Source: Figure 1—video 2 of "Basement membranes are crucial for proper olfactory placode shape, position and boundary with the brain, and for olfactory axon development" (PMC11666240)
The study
The authors examine Laminin γ1, a component of basement membranes (sheets of extracellular matrix), during development of the zebrafish olfactory placode (OP), the neighbouring brain and the olfactory axons, using live imaging and a laminin γ1 mutant.

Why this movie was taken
It is part of the basic description of Laminin in living, non-mutant embryos. Green is Laminin γ1 fused to sfGFP under its own promoter; magenta is cytoplasmic RFP in OP cells, including their axons, and in peridermal skin cells. Confocal, one z-section, frontal view, left side of the embryo only; dorsal is up, lateral is left. One frame every 10 min, clock in minutes; scale bar 25 µm. Single panel after a title card. The text mentions two time-lapses of the same embryo in this file, so the clock may restart; exact starting age is not given. Arrowheads and dots were added by the authors: yellow for a site at the OP, blue for a site at the brain, pink for brain cells.

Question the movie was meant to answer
How is Laminin γ1 distributed around the OP and brain over time, and how does this relate to the RFP-labelled cells and axons?

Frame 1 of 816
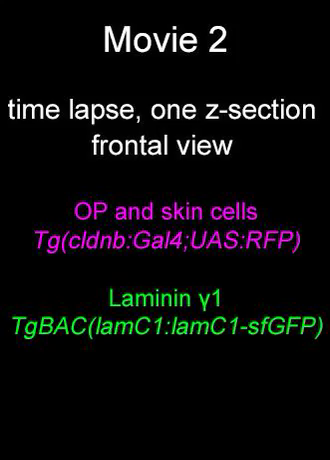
The zebrafish olfactory placode is a cluster of neuronal progenitors and early neurons lying between the skin and the forebrain. From other work, placodal cells gather into a compact cluster beside the brain between about 15 and 21 hpf, and the first pioneer axons already run dorsally along the brain wall by 20 hpf, toward the future olfactory bulb (PMC5561127). These early axons form while the cluster is still assembling, by retrograde extension: tips stay attached at the brain surface while cell bodies are displaced laterally (PMC5561127).

Laminin γ1 is one chain of the αβγ laminin trimers that cells secrete and that polymerise on their basal surfaces, bound by integrins and dystroglycan, to found a basement membrane. Such a sheet could keep placode and brain apart and give cells a surface to slide on, yet axons must leave one tissue and enter the other, so any continuous sheets would have to be opened or left incomplete at the crossing point.

The movie asks where Laminin γ1 builds up around each tissue, and whether gaps coincide with RFP-labelled axons. The sfGFP fusion reports the protein itself, including any still inside secreting cells; RFP fills placodal cells, axons and periderm. This frame is only the title card, so the tissue's starting state cannot yet be judged.

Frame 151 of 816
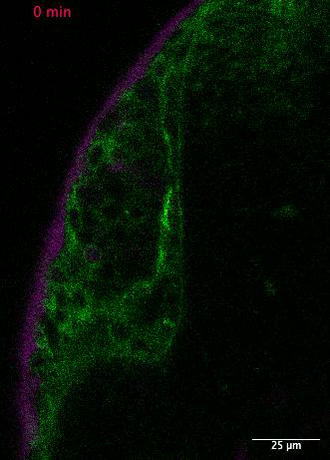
At 18 hpf, the age given on the second card, placode and brain already face each other across two separate Laminin sheets. The brain's is thin and fairly even along its lateral surface; the placode's is brighter but patchy, strongest midway along its medial face and curving laterally beneath the cluster. The sheets lie only a few micrometres apart, so each tissue probably assembles Laminin on its own basal surface. The uneven placodal sheet suggests a matrix still being built, with polymer accumulating locally.

Cells ventral and lateral to the placode carry diffuse Laminin γ1 around dark, nucleus-sized spaces, which fits protein in their secretory pathway; some may be neural crest or skin cells supplying matrix.

RFP fills the periderm but is barely detectable in the placode, so axons cannot be judged yet. The placodal sheet dims just dorsal to its brightest stretch, near faint RFP. This could be an early weak point where axons will exit, but one noisy section cannot distinguish an opening from thin matrix.

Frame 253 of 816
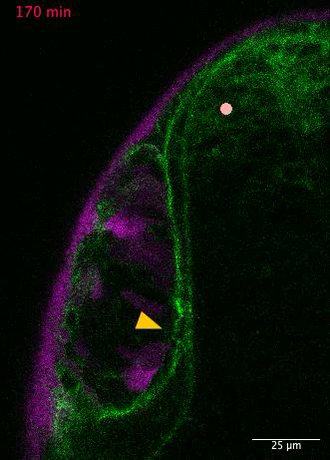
Over nearly three hours the placode consolidates its basement membrane while a local break appears in it. Laminin γ1 now runs as a more even sheet along most of the medial face, rounds the ventral edge and caps the dorsal end, so the cluster is largely enclosed. At the arrowhead, the sheet is continuous at 60 min and first interrupted at 70–80 min, as a narrow step between two bright stretches. From 90–100 min the ventromedial sheet below it thins and frays into scattered Laminin, and it stays that way through 170 min. The facing brain sheet remains continuous.

Placodal cells have meanwhile switched on RFP. One extends a thin process to the medial sheet by 70 min and looks shorter and broader by about 120 min. By 170 min cells dorsal and ventral to the break slant toward it, as expected if axons were gathering there, though none visibly crosses. RFP is only now rising in the placode, so unlabelled axons could already be present. Cells may be degrading or pushing aside the matrix, but drift in the section could contribute. My suggested dorsal weak point was wrong: that stretch filled in, and the break lies ventral to the brightest stretch.

Dorsal brain cells, dotted, carry stronger diffuse Laminin γ1 than at the start, probably newly made protein for the brain's own sheet.

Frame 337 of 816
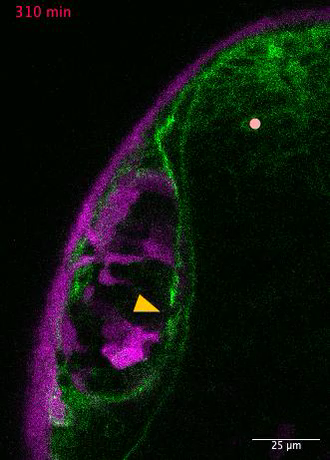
The placode keeps the break in its medial basement membrane open while its neurons reorganise around it. From 170 to 310 min the Laminin sheet stays interrupted at the arrowhead. The gap is clearest near 260 min, when the sheet ends in bright, ragged edges, and scattered Laminin remains at 310 min. Persistence over more than two hours argues against momentary drift, and the bright edges suggest displaced or locally remodelled matrix, though a single section cannot separate these from proteolysis.

The first sign of axons outside the placode is faint RFP between the two sheets, just dorsal to the gap. It appears as a small spot in a slight widening of that space at about 240–280 min, and the signal there roughly doubles over the interval. It is weak and cannot be followed through the gap to a cell. The facing brain sheet remains continuous.

Strongly RFP-positive ventral cells taper toward the gap's ventral rim until about 290 min, then look blunter. Farther dorsally, slender cells span from beneath the skin to the intact sheet by 280–310 min. The cluster also shortens dorsoventrally, its dorsal end withdrawing roughly 10 µm while the sheet left above it kinks laterally. This fits compaction. The ventral Laminin sheet dims, so enclosure there is weakening or tilting out of the section.

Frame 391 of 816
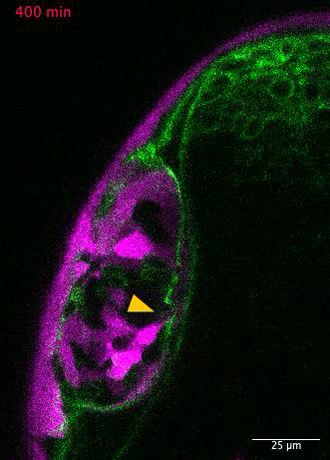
Placodal neurons now converge on the opening in their basement membrane, and RFP-labelled axons are probably passing through it. The bright ventral cells, blunt at 310 min, extend toward the opening by 340–350 min; by 400 min one narrows to a fine RFP-positive tip at its rim. Faint RFP enters the opening itself at about 370 min, in line with the RFP already lying between the two sheets, as expected for thin axons, though one section cannot trace it to a cell body. At 370 min the Laminin briefly shows a bright rim below the opening as well as above. The break stays sharp-edged above the tip at 400 min, so it is a lasting exit site. The facing brain sheet is dim but shows no clear break, so entry into the brain is not evident.

RFP-negative cells inside the placode gain weak, diffuse Laminin γ1, clearer from about 350 min, perhaps making matrix themselves. Dorsal brain cells increasingly show Laminin around dark nuclei, consistent with protein in the secretory pathway. The placode's dorsal end rounds up beneath a Laminin cap that meets the skin, continuing its compaction.

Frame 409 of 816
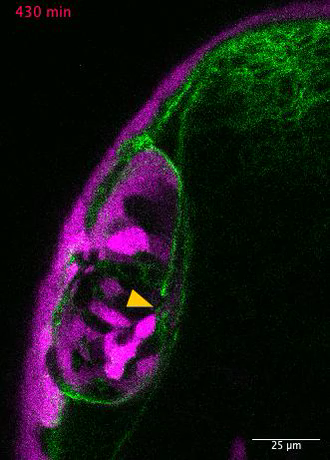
The opening in the placode's basement membrane persists while neurons rearrange inside it, but axon exit is no clearer than before. Through 430 min the dorsal Laminin flap straightens into a more continuous sheet that still ends abruptly in a bright edge at the opening. Repair or realignment of the sheet above the opening therefore does not close it.

The bright ventral neuron loses its fine tip by 410 min and now ends bluntly at the ventral rim, so the tip either retracted or left this section. A more weakly RFP-positive cell beside it becomes spindle-shaped by 420–430 min, pointing medially toward that neuron's end. Faint RFP lingers between the sheets, compatible with thin axons, and the dim brain sheet still shows no definite break.

Laminin γ1 also strengthens along the ventrolateral placode. My earlier suggestion of weakening ventral enclosure now looks wrong; tilt probably explains that dimming. Dorsolaterally, Laminin outlines a slender RFP-negative space between placode and skin, perhaps a flattened cell.

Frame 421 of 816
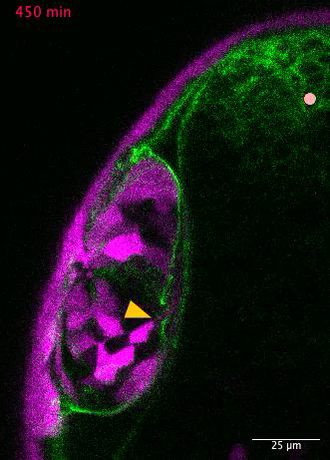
The placode's exit site is now a discrete opening with a Laminin rim on both sides. The dorsal sheet still ends in a bright edge, and at 440–450 min Laminin γ1 also forms a sharp short sheet along the ventral rim, leaving a gap of roughly 5 µm. A similar lower rim showed fleetingly at 370 and 420 min, so it is being seen more steadily rather than appearing for the first time. Local assembly or reorientation of matrix at the edge could produce this, although the section is also shifting through the tissue.

The bright ventral RFP-positive profile tapers toward the opening again by 440 min, so its earlier blunt end was probably temporary or out of plane. By 450 min its medial part is separated from the larger body, showing either two cells or one neuron whose connecting neck has left the section. Faint RFP spans the opening and the space beyond, which strengthens the case for axons leaving here, but the brain sheet shows no clear break.

Dorsal brain cells, dotted, retain diffuse Laminin, consistent with continued production.

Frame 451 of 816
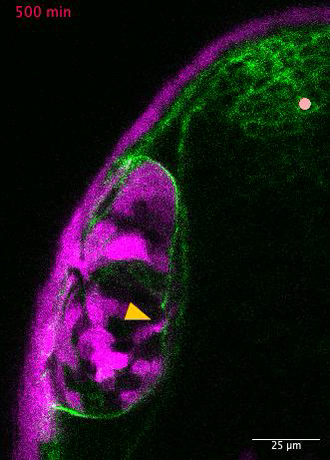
A placodal neuron now holds a process in the basement-membrane opening, the best evidence so far that axons leave here. The medial RFP-positive profile tapers to the rim at 460 min, and by 470 min it appears joined to the larger bright body, favouring my one-neuron reading, although overlapping cells could look the same. From 480 min its thick medial part thins to a slender, dimmer process whose tip stays at the gap, next to faint RFP between the sheets. A tip held in place while the cell behind it thins would fit retrograde axon extension, but the bulk could also have left the section. The brain sheet beyond still shows no clear break.

Just ventral, a long RFP-positive cell rounds up by 490 min and two smaller profiles lie there at 500 min, possibly a division.

In dorsal brain, Laminin γ1 resolves into rims around dark, elongated nuclei, strengthening the case for secretory-pathway protein.

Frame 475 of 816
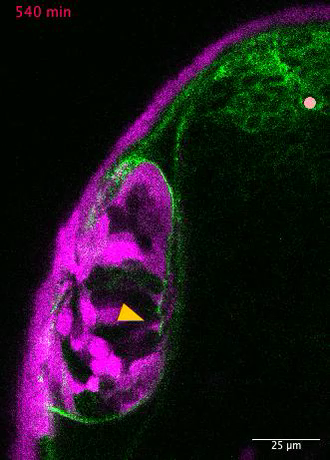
The placode's exit site becomes a narrower channel that keeps an axon-like process, and more axons seem to collect outside it. From 500 to 540 min a small RFP-positive tip stays in the opening, with Laminin γ1 edges close above and below it. The gap mostly measures 3–4 µm at 520–540 min, against 5–6 µm at 440–490 min, as if the matrix fits around what passes through, though single frames vary. RFP between the sheets becomes clearly stronger, roughly doubling, and continues dorsally from the opening, so axons probably run along the brain surface before entering; the brain sheet there is dim, without a definite break.

A second RFP-positive foot reaches the placodal sheet about 9 µm dorsal to the opening by 520–540 min, so another neuron may be preparing to leave there.

The bright cell bodies meanwhile lie laterally as several rounded profiles, separated from the tip by mostly RFP-negative tissue. This is compatible with retrograde extension, but no connecting shaft is visible, so the tip's owner is unknown.

The two ventral profiles give way to one broad, medially slanting profile, so my suggested division is unsupported. The dorsolateral RFP-negative space fills with RFP and speckled Laminin by 530 min, perhaps as cells there rearrange.

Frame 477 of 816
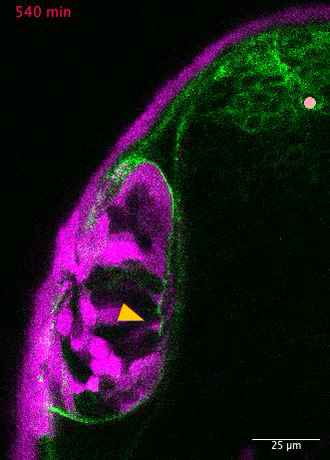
The system has not moved on: the clock still reads 540 min and the embryo is in the same state, so this held frame says nothing new about dynamics.

It does allow a closer look at the exit site. The RFP-positive tip ends in a gap of only about 3–4 µm in the placode's Laminin sheet, with Laminin γ1 touching its medial end and continuing just ventral to it. In this section alone the process could be threading a narrow opening or pressing against thin matrix. A z-stack of the same embryo at this time point favours a true passage: the break recurs over many neighbouring sections, several RFP-positive processes point into it, and a second break lies farther dorsally. The exit is therefore more than one pinhole.

RFP occupies the space between the two sheets, reaching at least 15 µm dorsally from the opening. That fits axons that have already left the placode and run along the brain surface, as pioneer axons do in other work (PMC5561127), although continuity with this particular tip is not visible. The facing brain Laminin is dim and diffuse here, so entry into the brain remains unresolved.

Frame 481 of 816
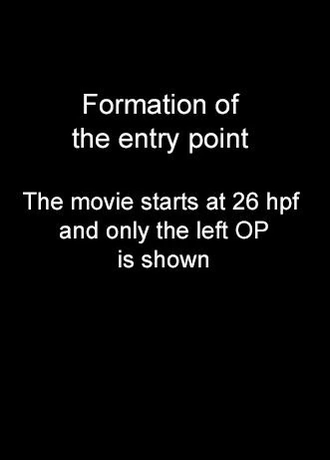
The card shows no tissue, so the system's state cannot be read from it, but it moves the question from axons leaving the placode to axons entering the brain. The authors call the next sequence "formation of the entry point" and start it at 26 hpf. The first series began at 18 hpf and ran 540 min, to about 27 hpf, so the two should overlap by roughly an hour if the stated ages are exact. The brain's basement membrane would then begin opening around or after the time the placodal exit was already established, making exit and entry separate, staggered events.

The overlap also suggests, though this is a guess, that the entry point lies at another depth, which could explain why the brain sheet never clearly broke in the earlier section. The test is whether brain Laminin γ1 starts continuous and then opens, and whether RFP-positive axons are already there when it does.

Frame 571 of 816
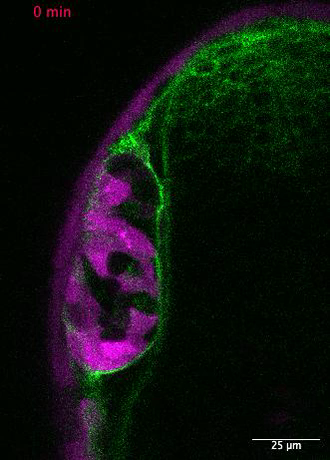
At 26 hpf the placode is a compact, ovoid cluster, about 80 µm tall, that lies against a brain whose Laminin sheet is still closed in this section. This gives the closed starting point that the entry-point test needs. The placodal sheet runs along the medial face and under the ventral end, and joins thick Laminin γ1 at the dorsal tip. The brain sheet runs parallel, only a few micrometres away, dimmer and more diffuse ventrally.

Many placodal cells are now strongly RFP-positive, and several press broad or tapering medial ends against their own sheet. No RFP-positive axon is evident between the sheets or inside the brain. The exit opening is not obvious either, which supports my guess of a different depth, since this series should overlap the first.

Some RFP-negative placodal cells contain weak Laminin γ1, and dorsal brain cells show it around dark nuclei, consistent with continued synthesis while the sheets are maintained or extended.

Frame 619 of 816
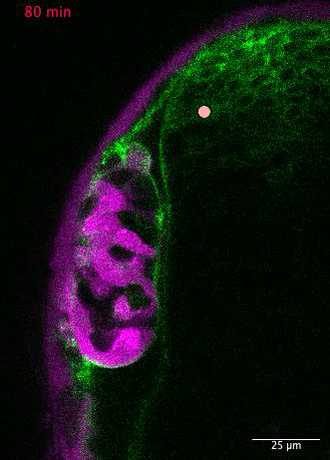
The brain keeps its basement membrane closed for the first 80 min, so no entry point has formed in this section. Its Laminin γ1 sheet stays traceable past the whole placode, though faint ventrally, and no RFP-positive axon appears beyond it.

The placode's own sheet is changing more. Its ventromedial stretch dims by 80 min to little above background, while Laminin persists higher on the medial face and around the ventral end. This could be early thinning or remodelling, but a tilt of the sheet would look similar.

Against this stretch, a wedge-shaped RFP-positive cell points medially until 40 min; from 50 min its body looks blunter, and RFP-positive cytoplasm curves around a neighbouring RFP-negative cell that contains weak Laminin. At the dorsal tip, a cell carrying both Laminin and weak RFP rounds up by 80 min, perhaps to divide.

Dorsal brain cells, dotted, still show Laminin around dark nuclei, as expected if they keep supplying matrix.

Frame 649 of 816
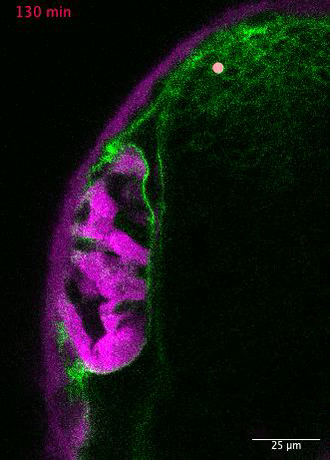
The placode and brain basement membranes separate dorsally, but the brain's sheet has not opened. By 120–130 min the placodal Laminin γ1 sharpens into a thin, bright line that curves over the dorsal tip and indents medially, while the brain sheet stays nearly straight a few micrometres away. The two sheets can therefore bend independently, probably as placodal cells change shape, although a changing section could add to the effect.

The rounded dorsal cell flattens into a wedge beneath this cap, with no daughter pair visible, so my suggested division is unsupported. The ventromedial placodal sheet is also traceable again at 130 min, which favours tilt over the thinning I proposed.

RFP-positive cells increasingly fill the middle of the medial face and press broad ends against the sheet, squeezing the Laminin-containing RFP-negative cell into a narrower profile. A trace of RFP lies between the sheets just below the indentation at 130 min, possibly an axon but near noise. Dorsal brain cells retain diffuse Laminin.

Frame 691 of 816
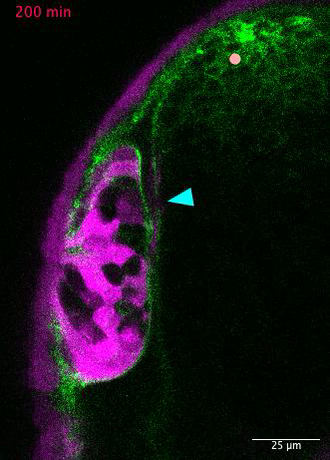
The brain's basement membrane now shows its first likely opening in this section, and RFP-positive axons have reached its surface beforehand. The trace of RFP between the sheets at 130 min becomes a clear strand from 140 min beside the brain, so my axon reading is strengthened. It brightens below the future gap, and by 150–160 min streaks of RFP already extend dorsally along the brain surface to about the level of the placode's dorsal tip. Near the crossing level a weak RFP haze also lies just on the brain side from 140–160 min, either blur from the strand or axons already entering in a neighbouring section. The brain's Laminin γ1 line weakens there at about 190 min and breaks at the arrowhead at 200 min, with RFP in the gap, while Laminin remains traceable dorsally and ventrally.

This order, closed sheet, then axons alongside, then interruption, fits axons or nearby cells locally removing or displacing matrix. One dim section cannot exclude a sheet tilting out of focus or an earlier hole nearby, and no RFP clearly extends deep into the brain.

The placode's dorsomedial sheet loses its indentation by 190–200 min but stays continuous beside the gap, so these axons probably left elsewhere and travelled along the brain. Dorsal brain cells still contain Laminin, with brighter accumulations near the surface, perhaps extracellular deposits.

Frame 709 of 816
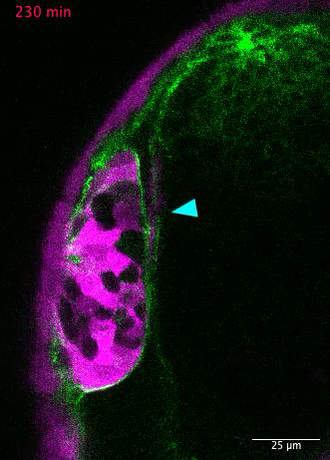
The brain's opening persists and now looks like a real entry point, with axons apparently passing through it. The brain's Laminin γ1 stays interrupted at the arrowhead from 200 to 230 min, while the sheet just ventral to it is distinct, which argues against simple tilt. Below the gap the RFP strand runs between the two sheets. By 230 min RFP is broader above it and lies partly on the brain side of the faint remaining Laminin line, as expected if axons cross there and turn dorsally just beneath the brain surface. None yet reaches deep into the brain, and one section cannot follow a single axon across.

The placode's dorsomedial sheet stays continuous beside the gap, but its indentation returns at 210–220 min and straightens again by 230 min, so its earlier loss was only temporary.

In dorsal brain, Laminin sharpens into a brighter line along the surface and strands radiating from a bright focus, probably as secreted protein is assembled into matrix.

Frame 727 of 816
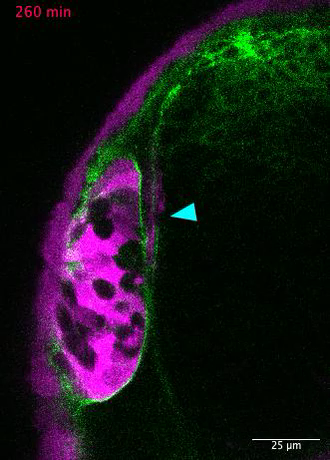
The brain's entry point stays open and axons gather more clearly on its inner side, strengthening the crossing interpretation. At 240–260 min the RFP forms a distinct bundle that lies between the two sheets below the gap, but on the brain side of the Laminin γ1 line above it, with a small medial bulge at the gap itself by 260 min. The brain sheet above is sharper at 260 min and runs from the dorsal surface down beside the axons. So the bundle probably passes through a local hole rather than a generally dissolved sheet. The bulge could be growing tips or axons bunching as they turn, but RFP still does not reach deep into the brain.

The opening has lasted an hour without visible resealing, perhaps because axons hold it open or matrix turnover continues there. The placode's facing sheet remains continuous, while its RFP-negative cells change shape only modestly. In dorsal brain, Laminin stays concentrated in a bright focus with radiating strands.

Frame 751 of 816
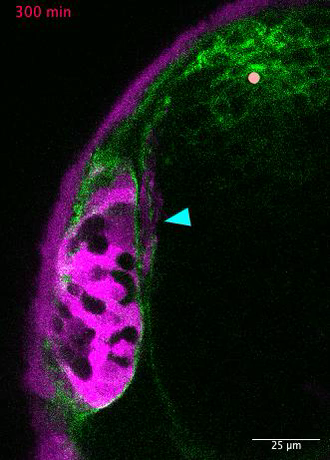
Axons occupy more of the brain's entry zone as they spread dorsally just inside its surface. The RFP bundle on the inner side extends roughly 10 µm farther dorsally by 300 min than at 260 min and looks wider and more strand-like around the opening. Thin Laminin γ1 remnants run between its strands, with the brain sheet resuming below. Axons may therefore be separating or threading through remaining matrix rather than crossing one clean hole. RFP still stays within a few micrometres of the surface, with none deep in the brain. The facing placodal sheet remains continuous.

In dorsal brain, the bright focus fades within 10–20 min and gives way to Laminin outlining several rows of rounded cells, dotted, consistent with continued production in their secretory pathway. So abrupt a change suggests that the section shifted, so my earlier reading of matrix assembling there is less secure, and some of the bundle's growth may also be drift. RFP-negative placodal cells along the medial face rearrange or change shape, without a clear division.

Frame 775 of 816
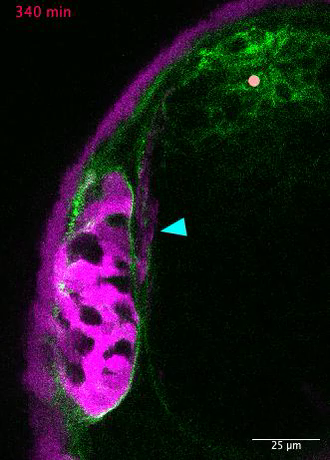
The axons on the brain side of the entry point keep advancing dorsally, and their front now looks like growing tips. RFP just beneath the brain surface extends as a thin, tapering strand roughly 15 µm beyond its 300 min limit. It is already higher at 320 min, and by 340 min it curves slightly medially toward the Laminin-producing dorsal brain cells. About 20 µm per hour is a plausible axon growth rate, and progress over successive time points favours extension over the drift I worried about, though drift could still add to it.

The brain's Laminin γ1 lies lateral to this strand, so the axons appear to run along the inner face of the basement membrane, perhaps using it as a substrate. At the arrowhead RFP still bulges medially without a continuous Laminin boundary, so the opening has lasted about 140 min.

The placode's facing sheet stays continuous. Laterally, an RFP-negative profile enlarges and rounds by 340 min, possibly before division, or because neighbouring cells overlap in this section.

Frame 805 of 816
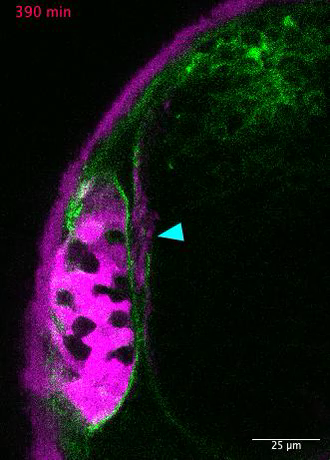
The brain's entry point is maintained as a stable passage, and its ventral edge becomes better defined. By 380–390 min the brain's Laminin γ1 forms a sharper line that ends just below the arrowhead. The RFP-positive bundle lies lateral to this lip, between the two sheets, then spreads onto the brain side above it. Its medial edge at the opening looks more irregular by 390 min, perhaps because axon tips or small branches probe the brain tissue there, though none extends deep. The hole has now lasted about 190 min without resealing, beside a continuous placodal sheet.

The dorsal axon front does not visibly advance, but it changes form. The thin strand seen at 340 min gives way by 370–390 min to a compact RFP-positive spot near its earlier limit, brighter than the strand was. This could be a growth cone that has paused, or axons turning and seen end-on as they leave the section, so the steady growth I described does not continue in this plane.

The large RFP-negative placodal profile becomes smaller and angular without daughters, leaving my suggested division unsupported. Laterally, another RFP-negative cell with a transient Laminin rim appears at 380 min, probably moving into the section.

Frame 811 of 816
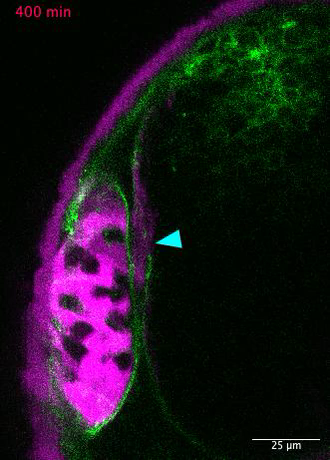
The brain keeps its entry point open, now for about 200 min, with axons still filling it. The brain's Laminin γ1 ends in a distinct lip just below the arrowhead. The RFP-positive bundle lies lateral to that lip and widens onto the brain side above it, with only a small Laminin fragment among the axons. A z-stack of the same embryo at this time point supports a real passage: the break spans several neighbouring sections, RFP fills it and continues dorsally inside the sheet, and a second break lies farther dorsally in some of them. A lasting, sharp-edged hole beside a continuous placodal sheet fits local matrix opening better than general loss, though the mechanism remains unseen.

The bundle's medial edge is smoother than at 390 min, so the irregularity I read as probing tips may have been brief or noise. The compact dorsal RFP spot remains without clear advance, which suggests a pause or a front outside this section, and no axon extends deep into the brain.

In the placode, the lateral RFP-negative profile becomes more clearly two-lobed. It was already partly lobed, so two neighbouring cells are likelier than a new division.

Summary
The olfactory placode and brain are each bounded by their own Laminin γ1 sheet, so axons joining them must pass two barriers, and in these sections the barriers open about ten hours apart. At 18 hpf the placodal sheet is patchy and the brain sheet more even. As the placode encloses itself and compacts, its ventromedial sheet breaks from 70–80 min. Faint RFP appears between the two sheets beside this break from about 240 min and in the break itself by 370 min. The break has sharp or ragged edges, shows a steady rim on both sides by 440 min at about 5 µm wide, and mostly measures 3–4 µm around an RFP-positive tip at 520–540 min, while RFP outside it strengthens.

In the second series, from 26 hpf, the brain sheet stays closed until about 190 min while an RFP strand, probably axons, extends along the brain surface from 130–140 min. The sheet is interrupted at 200 min, roughly 29 hpf. By 230–260 min RFP lies on its inner side, spreads dorsally until about 340 min, then shows no clear advance in this plane. The entry point remains open at 400 min. Dorsal brain cells contain Laminin throughout, as expected if they secrete it.

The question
Laminin γ1 forms two closely apposed but separate sheets, interrupted locally near RFP-positive processes. The movie largely answers the question. Distribution is clear (frames 151, 253, 571, 649). The exit gap is well supported (253–475). Axon passage through it is probable in this section (391, 421, 451), and a z-stack of the same embryo at the last time point shows the break, with RFP-positive processes in it, across many sections. The entry point is stronger: the sheet is closed at 649, interrupted with RFP at 691, and RFP lies on its inner side at 709–811; the matching stack shows this break in several sections too. One section cannot follow an axon from cell body to brain, show what opens the sheets, or fix when the first hole formed anywhere in the tissue.

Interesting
1. *The two openings may form differently.* The placodal gap precedes visible axons, whereas RFP reaches the brain before its sheet breaks. Axons may trigger entry but not exit. The first order is weak: RFP is only switching on then, and other work sees pioneer axons along the brain wall by 20 hpf (PMC5561127), so unlabelled axons could have been present. The second is firmer but holds only for this section, where weak RFP may already lie on the brain side by 160 min. Test: label pioneer neurons early, ablate them or delay their axons, and image both sheets in three dimensions.

2. *The openings stay local and last for hours.* Cells might degrade Laminin, push it aside or stop depositing it there; bright edges hint at displacement. I am confident of persistence but not of mechanism. Each site may also hold more than one hole, since the stacks show a second, more dorsal break at both. Test: follow photoconverted Laminin at the rims, with and without protease inhibition, and sever axons to see whether gaps reseal.

3. *Axons turn dorsally inside the brain surface.* They keep close to the sheet, which may guide them or simply confine them. I am fairly confident of the position, less of the apparent 20 µm/h advance and pause. Test: label single axons in three dimensions and disrupt brain Laminin or axonal integrins after entry.

